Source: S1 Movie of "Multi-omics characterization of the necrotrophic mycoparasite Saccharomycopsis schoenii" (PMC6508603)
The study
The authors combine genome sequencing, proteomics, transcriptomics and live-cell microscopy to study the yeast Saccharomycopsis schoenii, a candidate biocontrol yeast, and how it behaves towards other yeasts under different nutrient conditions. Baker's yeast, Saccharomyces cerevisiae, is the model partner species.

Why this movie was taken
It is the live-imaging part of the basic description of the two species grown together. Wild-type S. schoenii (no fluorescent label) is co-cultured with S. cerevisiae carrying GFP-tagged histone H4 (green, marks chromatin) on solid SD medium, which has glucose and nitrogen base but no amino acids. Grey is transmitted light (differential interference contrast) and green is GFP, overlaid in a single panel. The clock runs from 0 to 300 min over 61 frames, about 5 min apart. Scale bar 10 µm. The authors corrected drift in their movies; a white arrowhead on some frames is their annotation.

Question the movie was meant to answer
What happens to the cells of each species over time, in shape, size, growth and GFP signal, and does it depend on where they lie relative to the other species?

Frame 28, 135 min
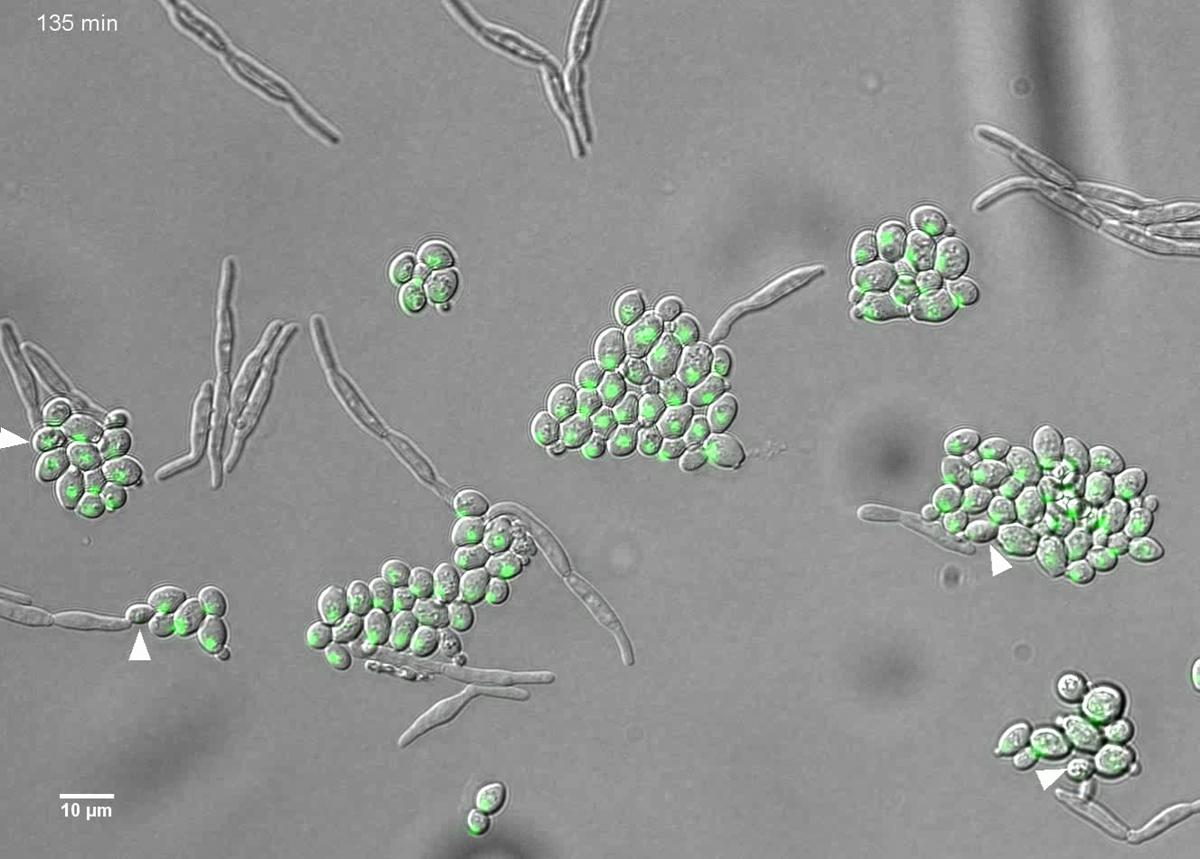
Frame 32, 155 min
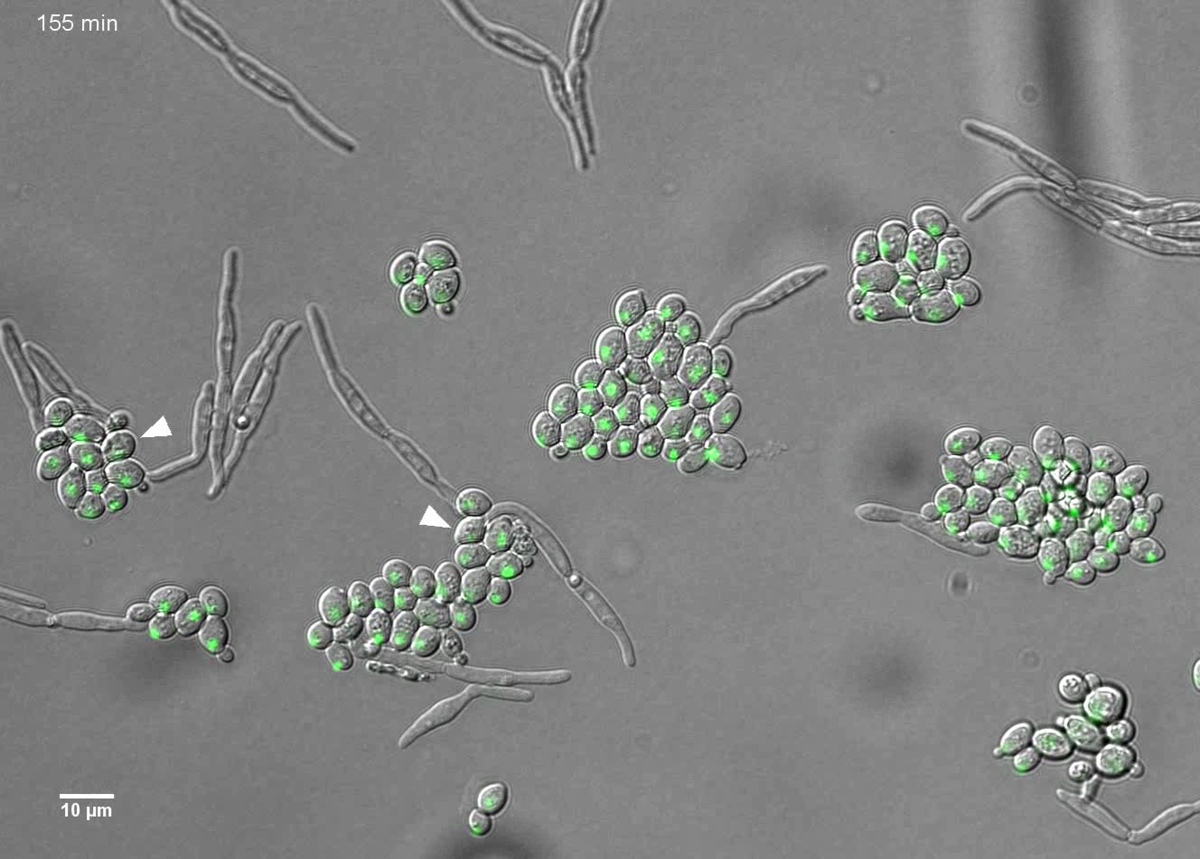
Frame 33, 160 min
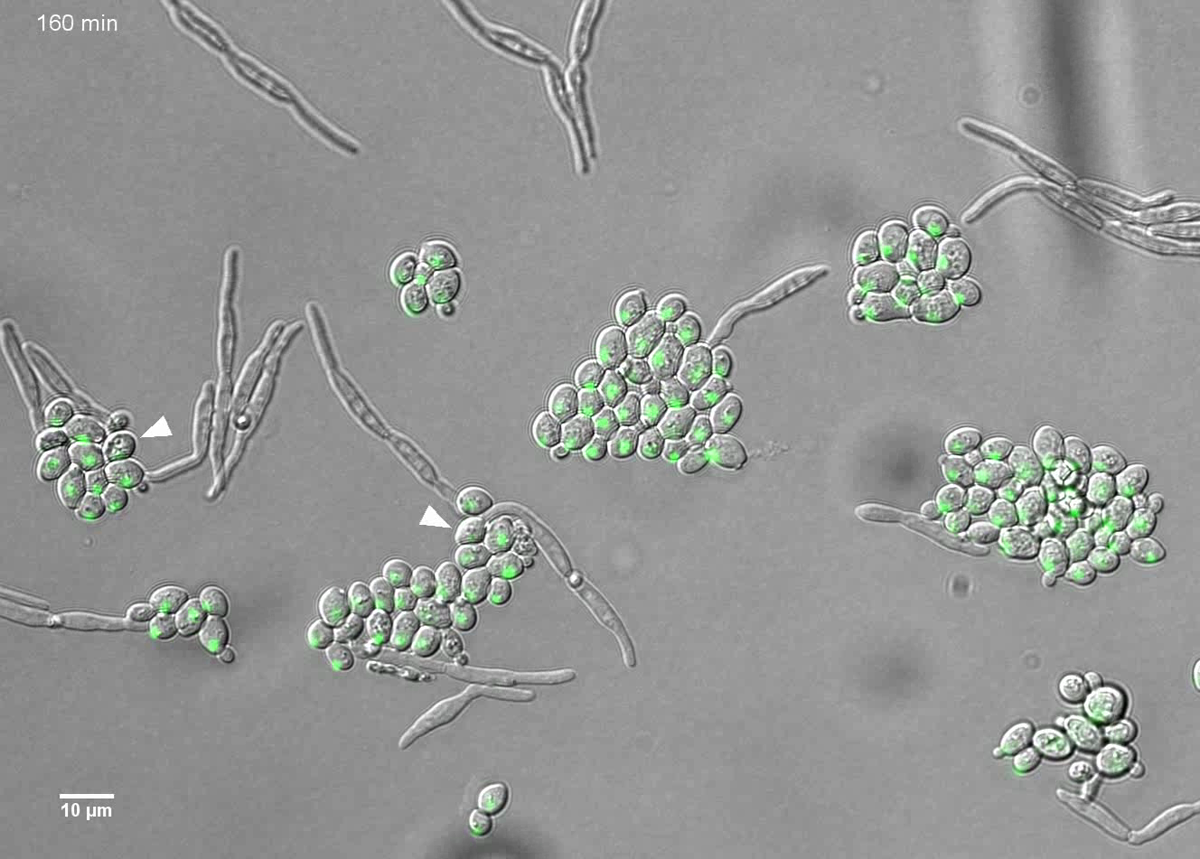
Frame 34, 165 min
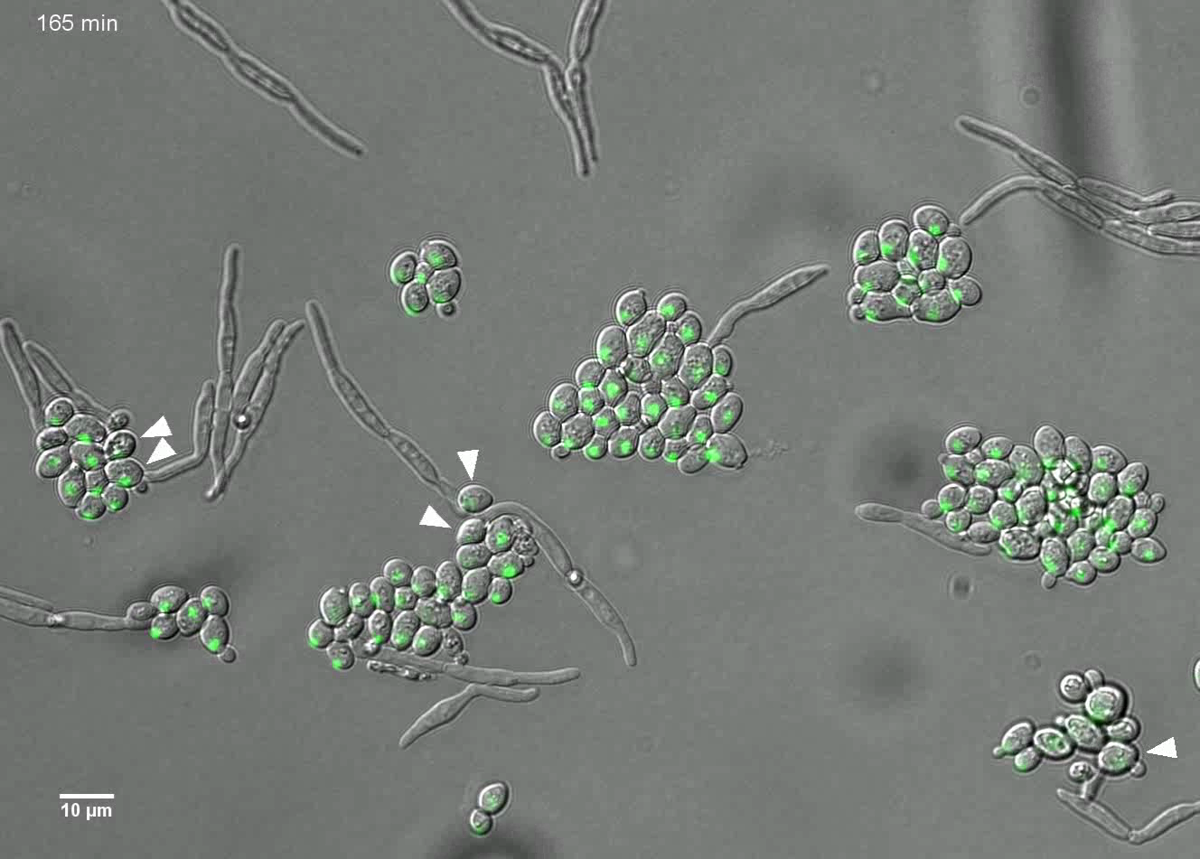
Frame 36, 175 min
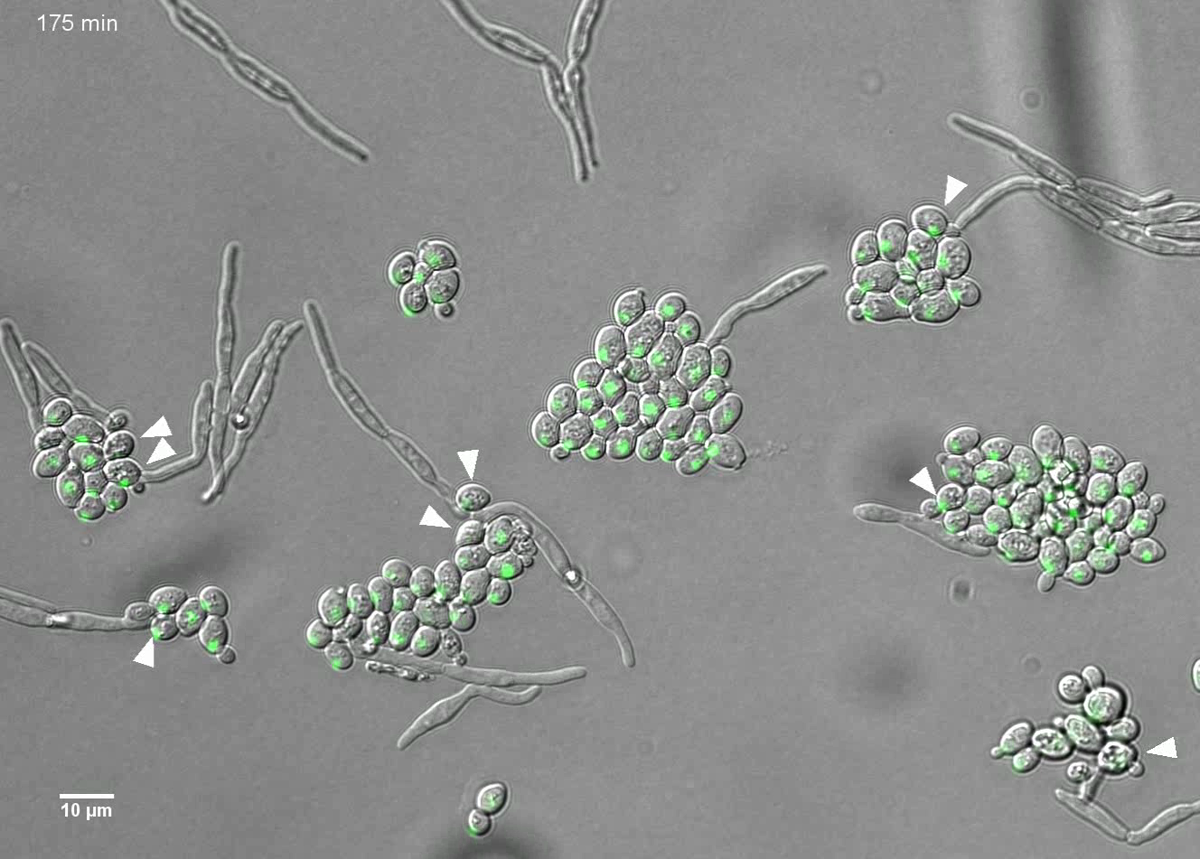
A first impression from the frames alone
A long-static attacker starts growing from its prey-free end only after its kills, with a lag of about an hour. Seen: the outer end of this cell stays essentially still for about three hours. The first prey it touches roughens at about 115 min and has shrunk by 135, and a second becomes grainy at 170-175. The outer end starts extending at about 190 and keeps extending to 300 min, while distant unfed tips slow down. The lower attacker of the first-attacked cluster behaves similarly: its free end is static through a kill at 55-60 min and moves by about 95. Inference: this within-cell switch is better evidence for feeding than comparing near and distant tips, and growth at the opposite end implies that prey-derived nutrients or a signal travel through the predator. Counter-evidence: the central attacker and the curved filament kill without lengthening later, and a delayed exit from dormancy could explain both killing and growth.

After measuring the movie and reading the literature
Predator yeast resumes growth after killing; already described
One predatory yeast cell began growing from the end away from its prey only after killing a neighbour, but tips touching no prey also speed up after a delay, and growth resuming after an attack was already published.

What cannot be tested comes first: there is no predator-only movie, septum stain, prey tracer or added methionine, so the cause of growth is open.

The timing is real in one cell. The outer tip of the flank predator creeps at 0.3 um/h and then extends at 6.6 um/h from about 188 min. Its first prey coarsens at about 120 min and loses green by 150, and a second, touched only through its bud, turns grainy at 170-180. The 14 um advance far exceeds drift.

Two parts of the description fail. First, the cell is not static until it has fed. Its prey-side end lengthens by roughly 4.5 um between about 105 and 160 min, starting before the prey looks damaged, and then stalls before the outer end starts. That resembles growth moving between sites. The outer segment, beyond a constriction, may be a daughter cell; this is inference.

Second, a delayed start is not specific to killers. All five measured tips touching no prey at the time speed up at 45-92.5 min, to 7.6-8.2 um/h. Onset follows a kill in three of four attackers, but two of those three, including the lower attacker offered as support, fall inside this unfed range; the dumbbell starts about 107 min before its prey dies. The curved attacker, said to kill without lengthening, grows a long prey-side arm.

Some measurements go against me. Four of the five unfed tips were slow rather than still before speeding up. The flank cell's onset is later than all five, a rank chance of one in six. At 210-300 min its tip is the fastest of eleven, although four other attackers run at 0.0-4.4 um/h and unfed tips at 1.3-5.3. A feeding effect in this cell is therefore not excluded, but one cell cannot show it, and passage of prey material through the predator was not measured.

The source paper does not discuss predator growth in the text I read or in Fig 1, S1 Fig and S2 Fig. Its Fig 1A shows a tip advancing but plots only prey. The nearest known result is the 2018 paper on the same species, which states that apical growth is absent during interaction and resumes after successful attacks. A 2024 paper with 29 events reports daughter growth halting and resuming at its earlier position. What is left as new is one cell's timing at the opposite end. A fair test would align many single predators to kill time, with a septum stain, traceable prey and predator-only controls.

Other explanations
1) Prey-derived nutrients reach the far end and start growth (about 22%). FOR: order of events in 1 cell; onset follows a kill in 3 of 4 attackers; the flank tip is the fastest of 11 at 210-300 min; transcripts suggest methionine acquisition. AGAINST: 2 of those 3 onsets fall within the unfed range; the dumbbell has the reverse order; 5 of 5 unfed tips start without contact; the cell's prey-side end grew before visible damage; other attackers slow late too. No nutrient was measured.
2) Independent late exit from dormancy or a cell-cycle delay in the outer segment (about 17%). FOR: onsets vary from 45 to 187.5 min; the segment looks separate. AGAINST: its delay is the longest of all. Untested without a septum or nuclear marker.
3) Drift, focus or decoding artefact (about 1%). AGAINST: the advance is about eight times the local drift.

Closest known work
NEAREST: PMC6175896 (2018; opened, passages read), same species on SD medium with Candida auris: cells 'did not show apical growth' during interaction and 'resumed polar growth after successful attacks'. Same: growth resumes after a kill. Differs: prey species; no far-end timing in the passages.
PMC11392346 (2024; opened, passages read), S. schoenii with S. cerevisiae, n = 29 events: daughter growth halted during predation and resumed at its previous position. Differs: CSM medium, nuclear and chitin markers.
PMC13608737 (2026 review; opened, passages read) and PMC12857228 (2026; opened, passages read): nothing on far-end onset in the passages.
LEFT AS NEW: only the measured timing in one cell, onset at 187.5 min at the end opposite the prey.

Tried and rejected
Swelling of the outer segment as an early response: first width estimate rose from 15.5 to about 26 px, ridge-to-ridge only 15.5 to 17.5 px, so rejected. The first drift script failed and was rerun; its sums include cell growth, so it is only a bound. Automatic prey-end tracking was disturbed by arrows and neighbouring prey, so that length is hand-read. The neighbour green control in a check also fell at 180-210, when the second prey is damaged, so it is not a clean live control. One top-right fit had a wide knee range on one window (32.5-97.5) and a tight one on another (90-95). The claim that unfed tips show the same fully static phase was narrowed: 1 of 5 does. Search for opposite-pole growth gave nothing useful.

